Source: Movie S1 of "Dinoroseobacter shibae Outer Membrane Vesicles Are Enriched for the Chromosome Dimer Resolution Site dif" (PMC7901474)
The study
The authors examine the membrane vesicles that D. shibae, a Gram-negative symbiont of dinoflagellates, releases during undisturbed growth. They use electron microscopy, particle tracking, live imaging, DNA sequencing, proteomics and fatty acid analysis to ask how vesicles form and what they carry.

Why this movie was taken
It is one of two time-lapse movies made to follow vesicle formation on single living cells. Strain DSM 16493 T, with no drug treatment described, was taken from an exponentially growing culture, immobilized on a 1% agarose pad containing defined saltwater medium with 20 mM succinate, and kept at 30°C. Imaging is phase contrast only (100x oil objective), with no dye or fluorescent marker; cells appear dark on a grey background. Single panel. One image was taken every 5 min for 24 h; a clock in hours is printed at top right (1 h in the first usable frame, 24 h in the last). Scale bar 2 µm.

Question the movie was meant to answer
Do living cells form vesicles during growth, and if so where on the cell, when, and what do the cells and vesicles do meanwhile?

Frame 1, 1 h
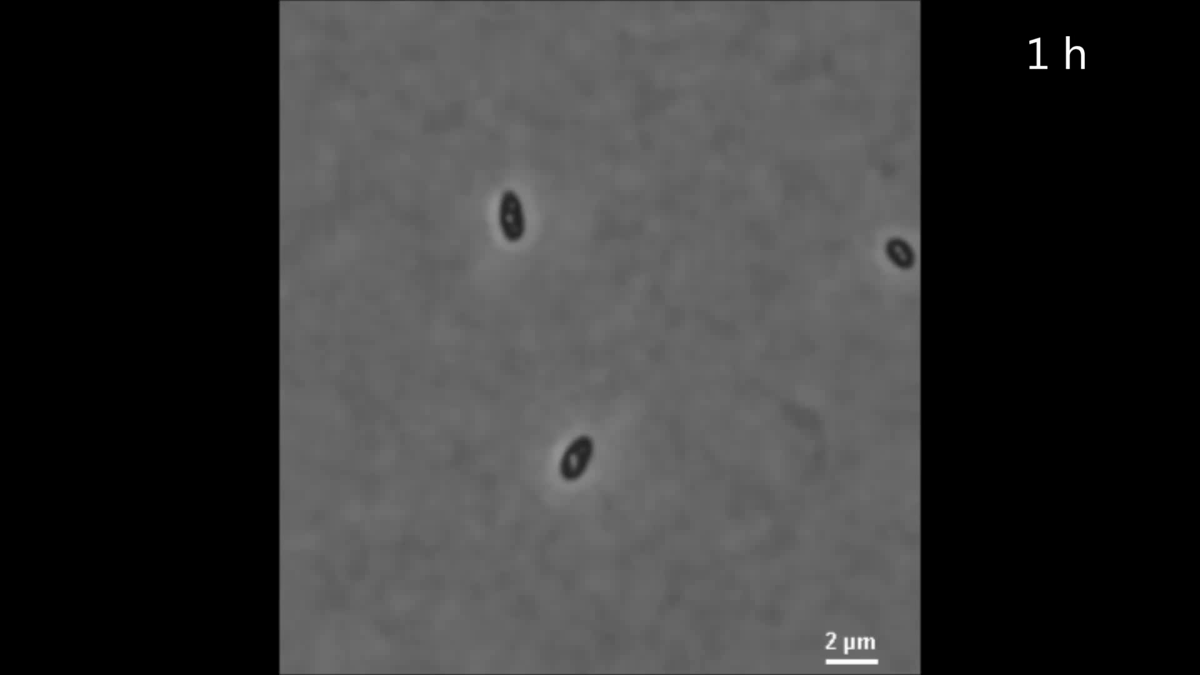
Three isolated *Dinoroseobacter shibae* cells sit on succinate agarose, each about to found its own lineage if it resumes growth. Each cell is wrapped in a Gram-negative envelope: an inner membrane, a thin peptidoglycan wall in the periplasm, and an outer membrane. To grow, the cell must enlarge all three layers together while copying its DNA; to divide, it must pull them inward and cut the wall between daughters. Where the outer membrane outpaces or loosens from the wall, it can bulge and pinch off as a vesicle, carrying periplasmic contents and sometimes DNA. In other bacteria, vesicles also come from cells that burst, so following living cells can separate the two routes and show whether release favours poles, flanks or the division site.

At 1 h the cells are intact, dense ovoids about 1.3 to 2 µm long. The shortest is probably at an earlier cell-cycle stage, although this species naturally varies in shape. None shows a clear constriction or an attached vesicle. Most bacterial vesicles are smaller than light microscopy resolves, so only large ones or clusters would appear here. The pale cell centres may be storage granules or a phase-contrast effect, and cannot be read as DNA.

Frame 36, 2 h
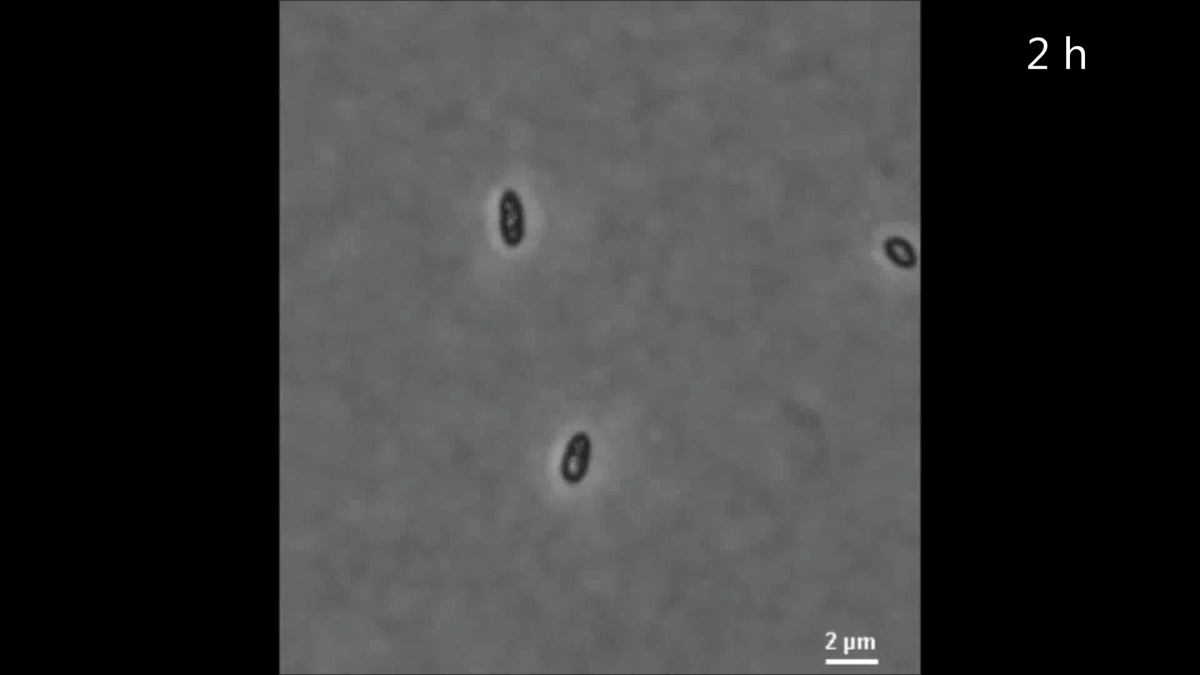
All three cells grow from the start on the pad, so succanate uptake is not the only inference: succinate metabolism is probably already supplying new envelope. The two larger cells lengthen from about 1.9 to 2.15 µm and 1.8 to 2.0 µm, and the smallest from about 1.3 to 1.45 µm, while widths stay near 0.9 to 1 µm. The smallest therefore enlarges by about the same fraction as the others, despite its size. Elongation at nearly constant width means wall synthesis is directed along the long axis, with both membranes expanding in step. The frames cannot show whether new wall enters at one pole or along the flanks; *D. shibae* is reported elsewhere to divide by both budding and binary fission [PMC4046655], so either is possible.

The lower of the two larger cells also turns slightly, mostly early on, probably as it settles or pushes against the agarose. The pale interior spots shift, but focus could explain that.

No cell constricts, bursts or carries a visible vesicle. This first stretch of elongation therefore proceeds without large-scale blebbing, though vesicles below optical resolution remain possible.

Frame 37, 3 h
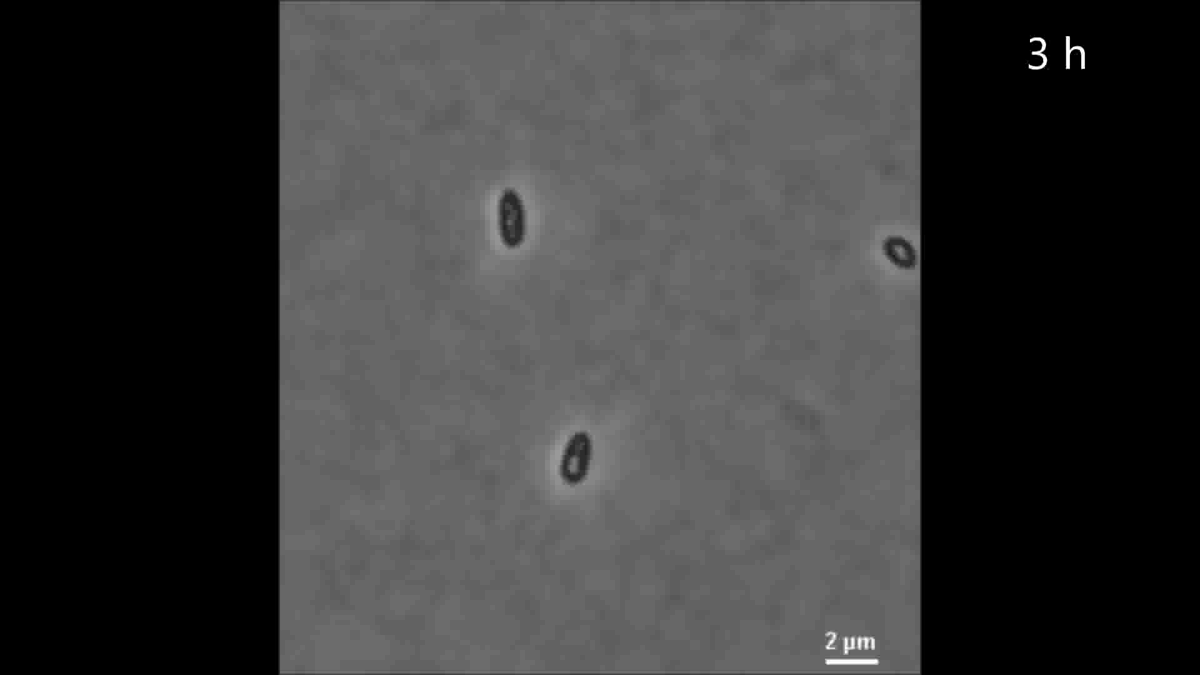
The three cells look unchanged because almost no time has passed: the clock turns from 2 h to 3 h between two successive frames, a few minutes apart. Each cell keeps its length, width and orientation, as expected for bacteria whose size would take many hours to double at the pace seen so far; envelope growth over a few minutes would add only about 0.01 to 0.02 µm, far below what can be resolved. The stillness is therefore no evidence of a lag or pause.

The cells stay phase-dark with smooth outlines, so they have kept their dense cytoplasm and have not lysed. No constriction or resolvable vesicle appears.

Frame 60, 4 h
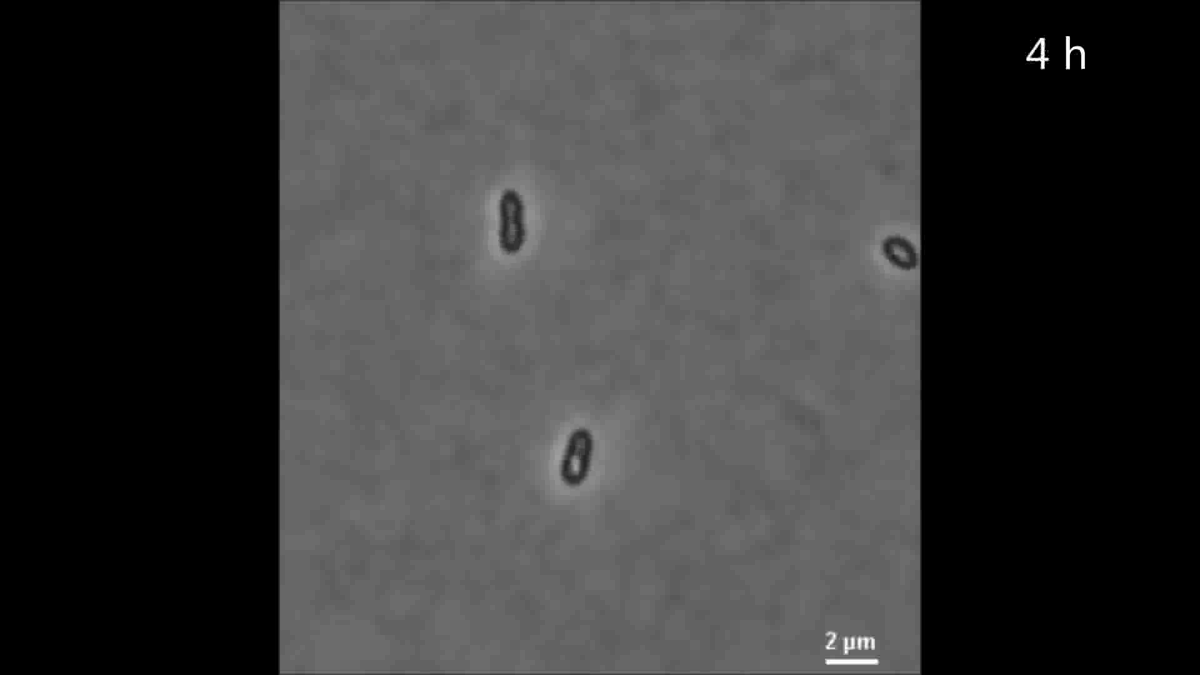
The upper of the two larger cells has begun to divide: it lengthens from about 2.15 to 2.35 µm, and late in the interval a shallow waist forms near its middle and persists. The envelope there is probably being drawn inward by the division machinery. In related bacteria an FtsZ ring directs new wall synthesis at midcell, and the Tol-Pal system helps keep the outer membrane tied to the invaginating wall. Two halves of similar size favour binary fission in this cell, though slight asymmetry cannot be excluded.

All three founders grow at nearly the same relative pace: each enlarges by roughly a tenth in area, the lower cell reaching about 2.2 µm and the smallest about 1.55 µm, neither with a clear waist. They therefore differ mainly in cell-cycle stage rather than in how fast they grow. Focus may sharpen the outlines, but it would not easily pinch one cell alone.

Constriction is where wall cutting could locally loosen the outer membrane, yet no resolvable vesicle appears there or at the poles.

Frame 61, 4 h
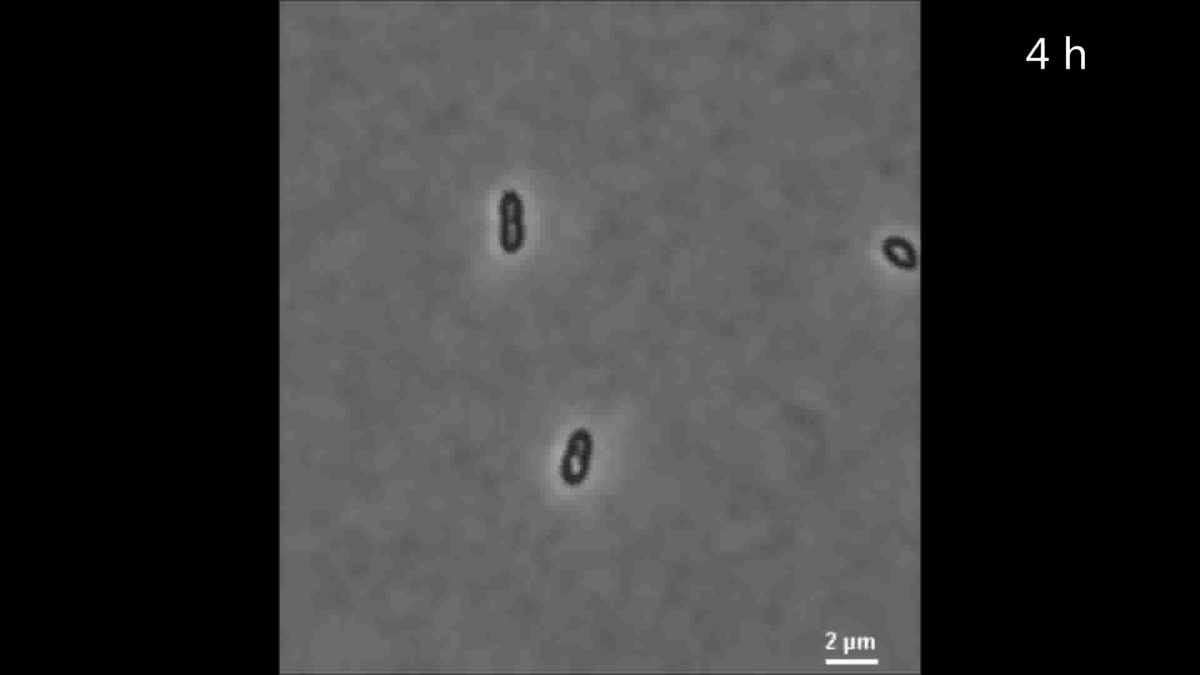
The dividing upper cell holds its shallow waist and all three founders keep their length, about 2.35, 2.2 and 1.55 µm, because only a few minutes separate this view from the last. Wall synthesis and remodelling at midcell can continue without a resolvable change on this timescale, so the pause says nothing about the pace of division. The two halves still form one continuous cell.

In both larger cells a darker zone near the middle splits the pale interior. This could be envelope or cytoplasm reorganising before division, but image sharpness also changes here, so the lower cell cannot yet be called dividing.

All three cells remain dense and intact, with no resolvable vesicle at the waist, flanks or poles.

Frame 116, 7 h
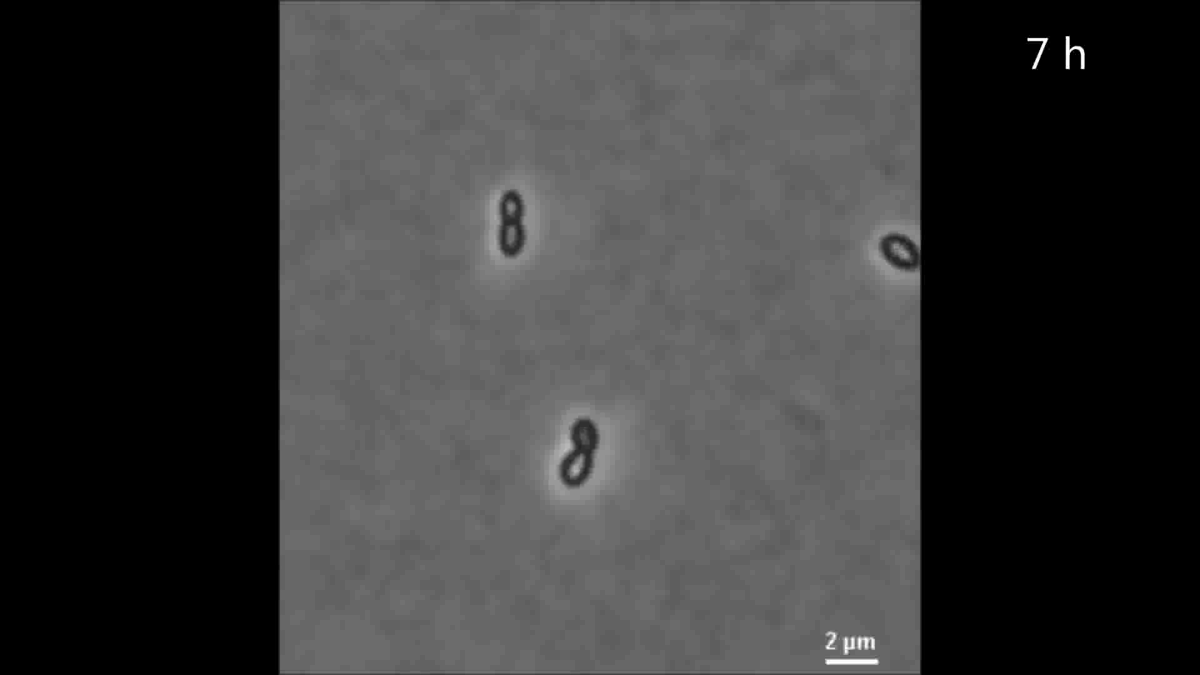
Both larger cells are now dividing, so the dark midcell zone in the lower one was more likely the start of division. The upper cell's waist deepens mainly by about 5 h and then barely changes, and its growth stops at the same time: it reaches about 2.5 µm by 5 h and adds almost nothing afterwards. Septum completion and wall cutting may continue below resolution, so it is unclear whether its cytoplasm is already partitioned.

The lower cell keeps growing: it lengthens from about 2.2 to 2.65 µm, pinches from about 5 h, and bends at the waist from about 6 h. Its far pole advances while the opposite pole stays put, which could mean unequal growth or one end adhering to the agarose. The bend probably reflects uneven constriction or elongation pushing against the gel at a weakened junction.

The smallest cell enlarges at a similar relative pace, to roughly 1.7 µm, but also widens from about 1.0 to 1.1 µm and shows no waist. No vesicle is resolvable, even at the deep waists, and both pairs remain joined.

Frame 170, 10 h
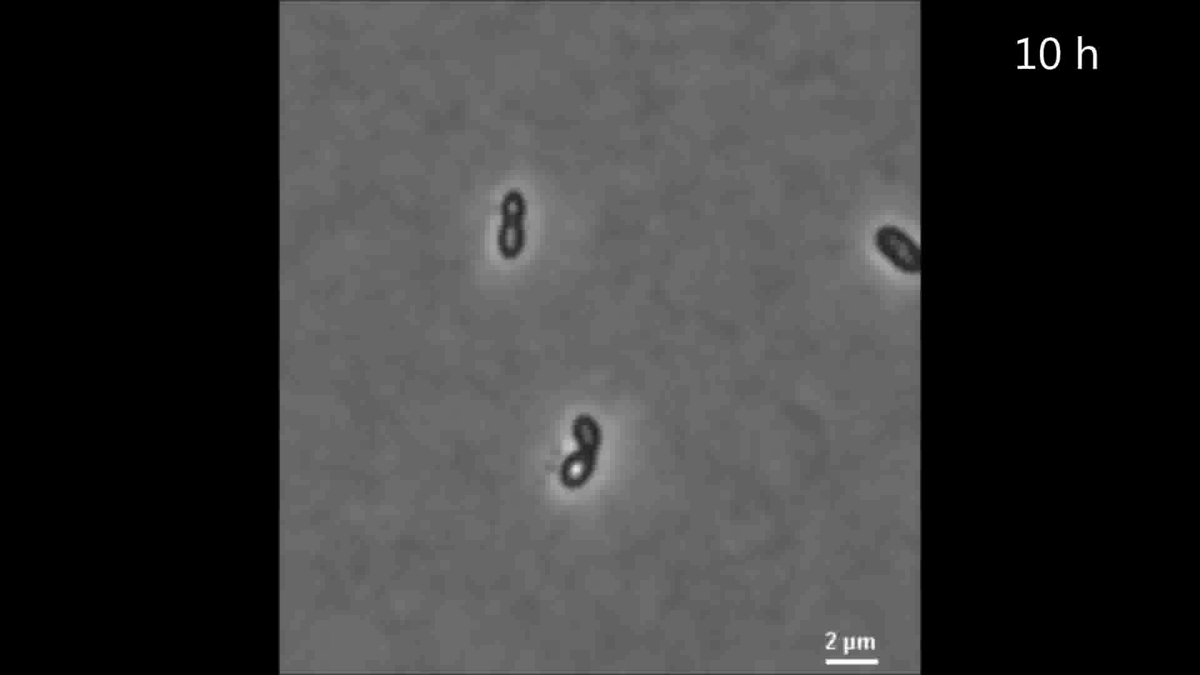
The lower dividing pair abruptly slows its growth at about 8 h and then probably releases its first resolvable vesicles. Its area had been doubling roughly every 9 h; afterwards that would take well over 30 h, and the pair lengthens only from about 2.65 to 2.8 µm while still bending. As in the upper pair, growth falls off once the waist is deep. From about 9 h, after a faint trace an hour earlier, small specks persist on the concave side of the bend, beside the waist and one daughter. Constriction could locally free outer membrane from the wall, but the specks are unlabelled and their release was not caught, so extruded cytoplasm or debris remains possible. That daughter's interior also turns brighter from about 9 h, unlike its sister's. This could mean thinned cytoplasm or a storage granule; focus alone would not easily affect just one half. Its outline stays dark and intact, which argues against full lysis.

The smallest founder, cut by the field edge, grows steadily from about 1.7 to at least 2.1 µm without a waist. It is now the clearest grower, and no specks surround it, so elongation alone does not yield visible ones. The upper pair has stalled at about 2.55 µm, still joined, perhaps with slow wall cutting or arrested growth.

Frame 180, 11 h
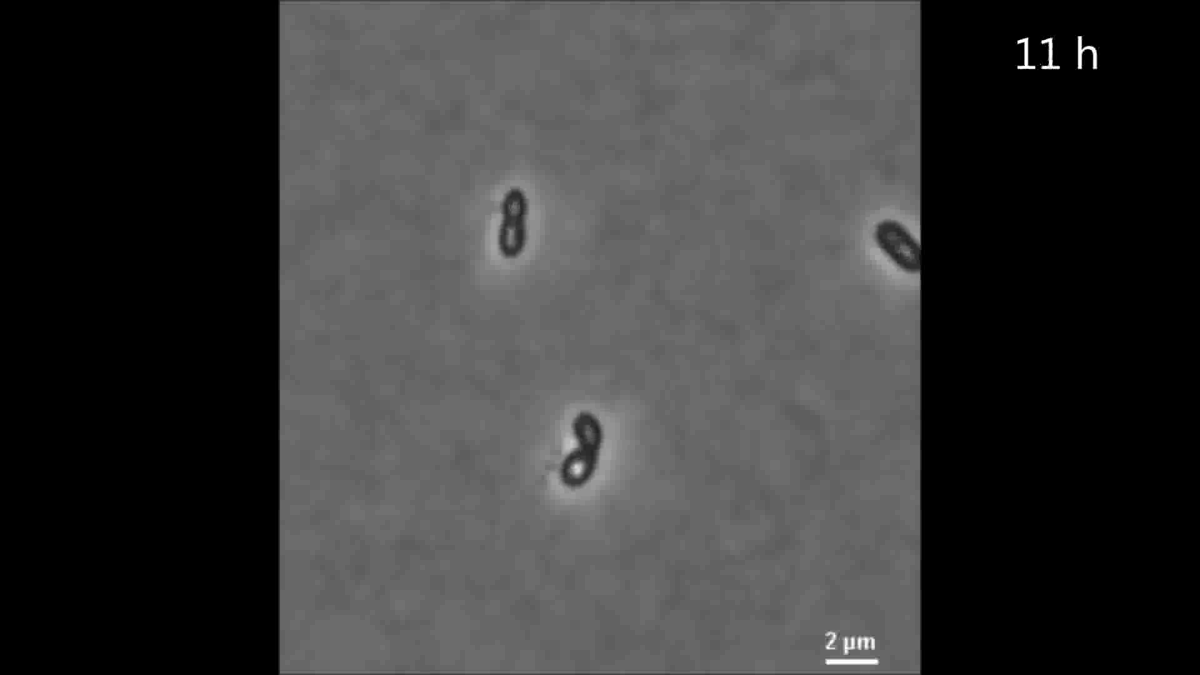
The two dividing pairs remain close to standstill, still joined at waists that have not measurably deepened, so wall cutting between daughters is either very slow or arrested. The cut-off founder is the only possible grower: its visible part extends by about 0.1 µm beyond the slight drift shared by all the cells, still without a waist. That continued growth suggests the pad still supplies usable nutrients, making general starvation a weaker explanation for the stalled pairs.

In the lower pair, the specks beside the bend stay in place without clearly multiplying, so any release was probably brief or is now slow. Agarose could hold vesicles, or equally debris, close to the envelope. The adjoining daughter keeps its bright interior and dark outline, which argues against progressive lysis but does not show that it is healthy.

The upper pair may now carry a faint bump or speck on one flank near its waist. If real, it could be a second vesicle site near a constriction, but it is at the limit of detection.

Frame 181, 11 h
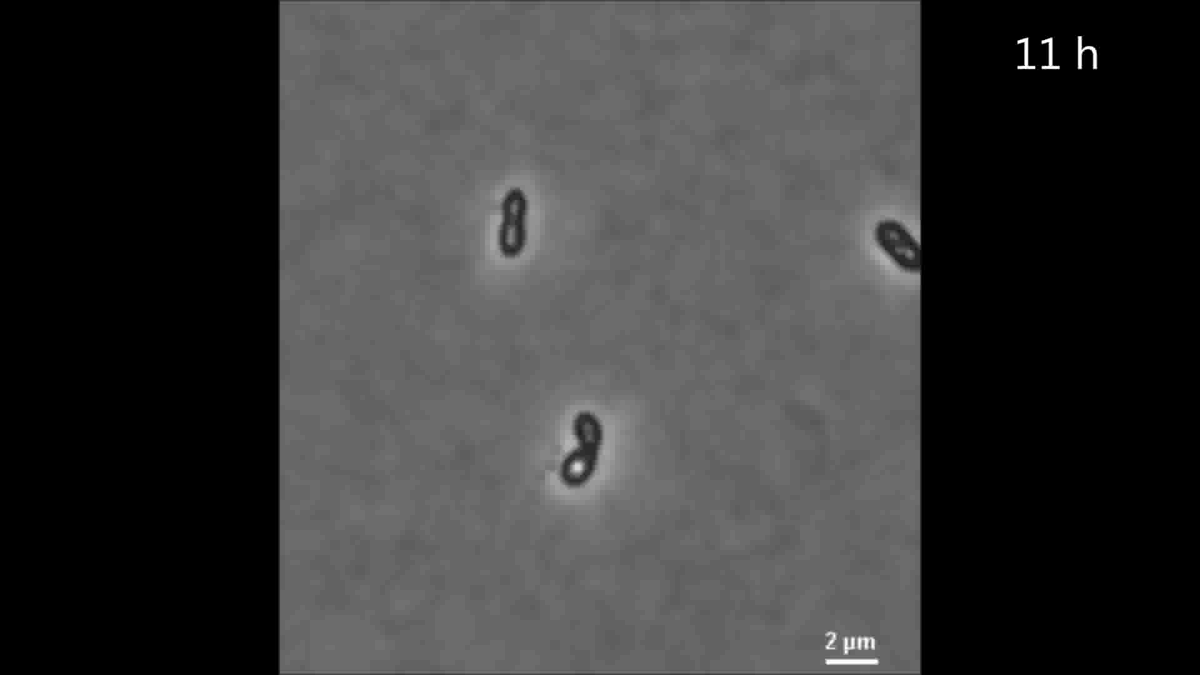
None of the three lineages visibly advances, as expected because only a few minutes have passed since the last view. Both dividing pairs keep their length and waist depth and stay joined. Envelope synthesis or wall cutting could continue without a resolvable change, so this step cannot separate slow division from arrest.

The cut-off founder shows no measurable extension either. Its pale interior looks more divided by a darker band, but its flanks do not pinch in, and a change in image sharpness from one view to the next would do the same, so this is not evidence of division.

The specks beside the lower pair's bend persist without clearly multiplying. The adjoining daughter keeps its bright interior inside a dark, closed outline, so it has not visibly lysed. The faint mark on the upper pair's flank looks softer, but over one step that neither confirms nor removes a second vesicle site.

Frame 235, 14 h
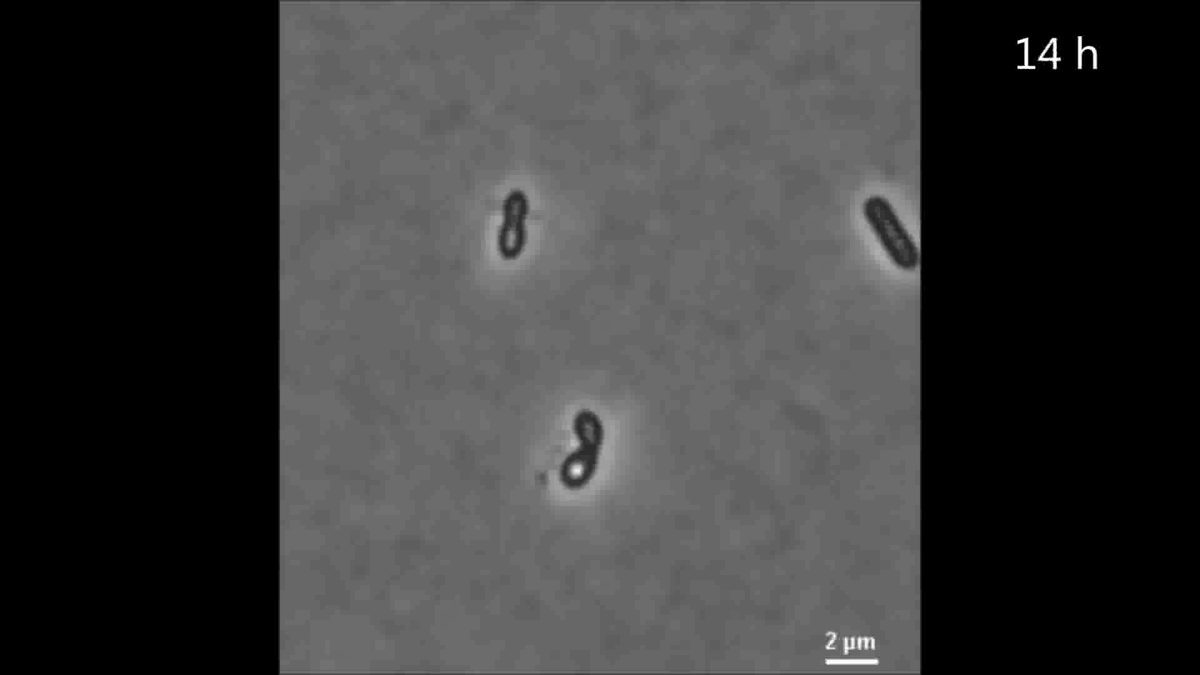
The cut-off founder elongates fastest of the three, while the two constricted pairs grow little or not at all and probably shed more envelope material. The founder's visible length rises from about 2.3 to 3.1 µm, partly because it turns and brings its far pole into the field, and it slims from about 1.1 to 0.95 µm. It is already longer than the other founders were when they constricted, yet has no waist, so division is delayed relative to growth or size at division varies widely. The lower pair still creeps from about 2.85 to 3.0 µm, so it is slow rather than arrested; the upper stays at 2.6 µm.

From just before 12 h, a speck appears and persists beside the upper pair near its waist, and another patch darkens on the opposite flank of its upper daughter, which strengthens the case for a second vesicle site. At about the same time a darker speck appears about 0.8 µm from the lower pair's bright daughter and stays. Vesicles or vesicle clusters held by agarose fit both, but leaked cytoplasm remains possible. Both pairs keep closed outlines, arguing against explosive lysis, and the smooth grower still has no resolvable specks.

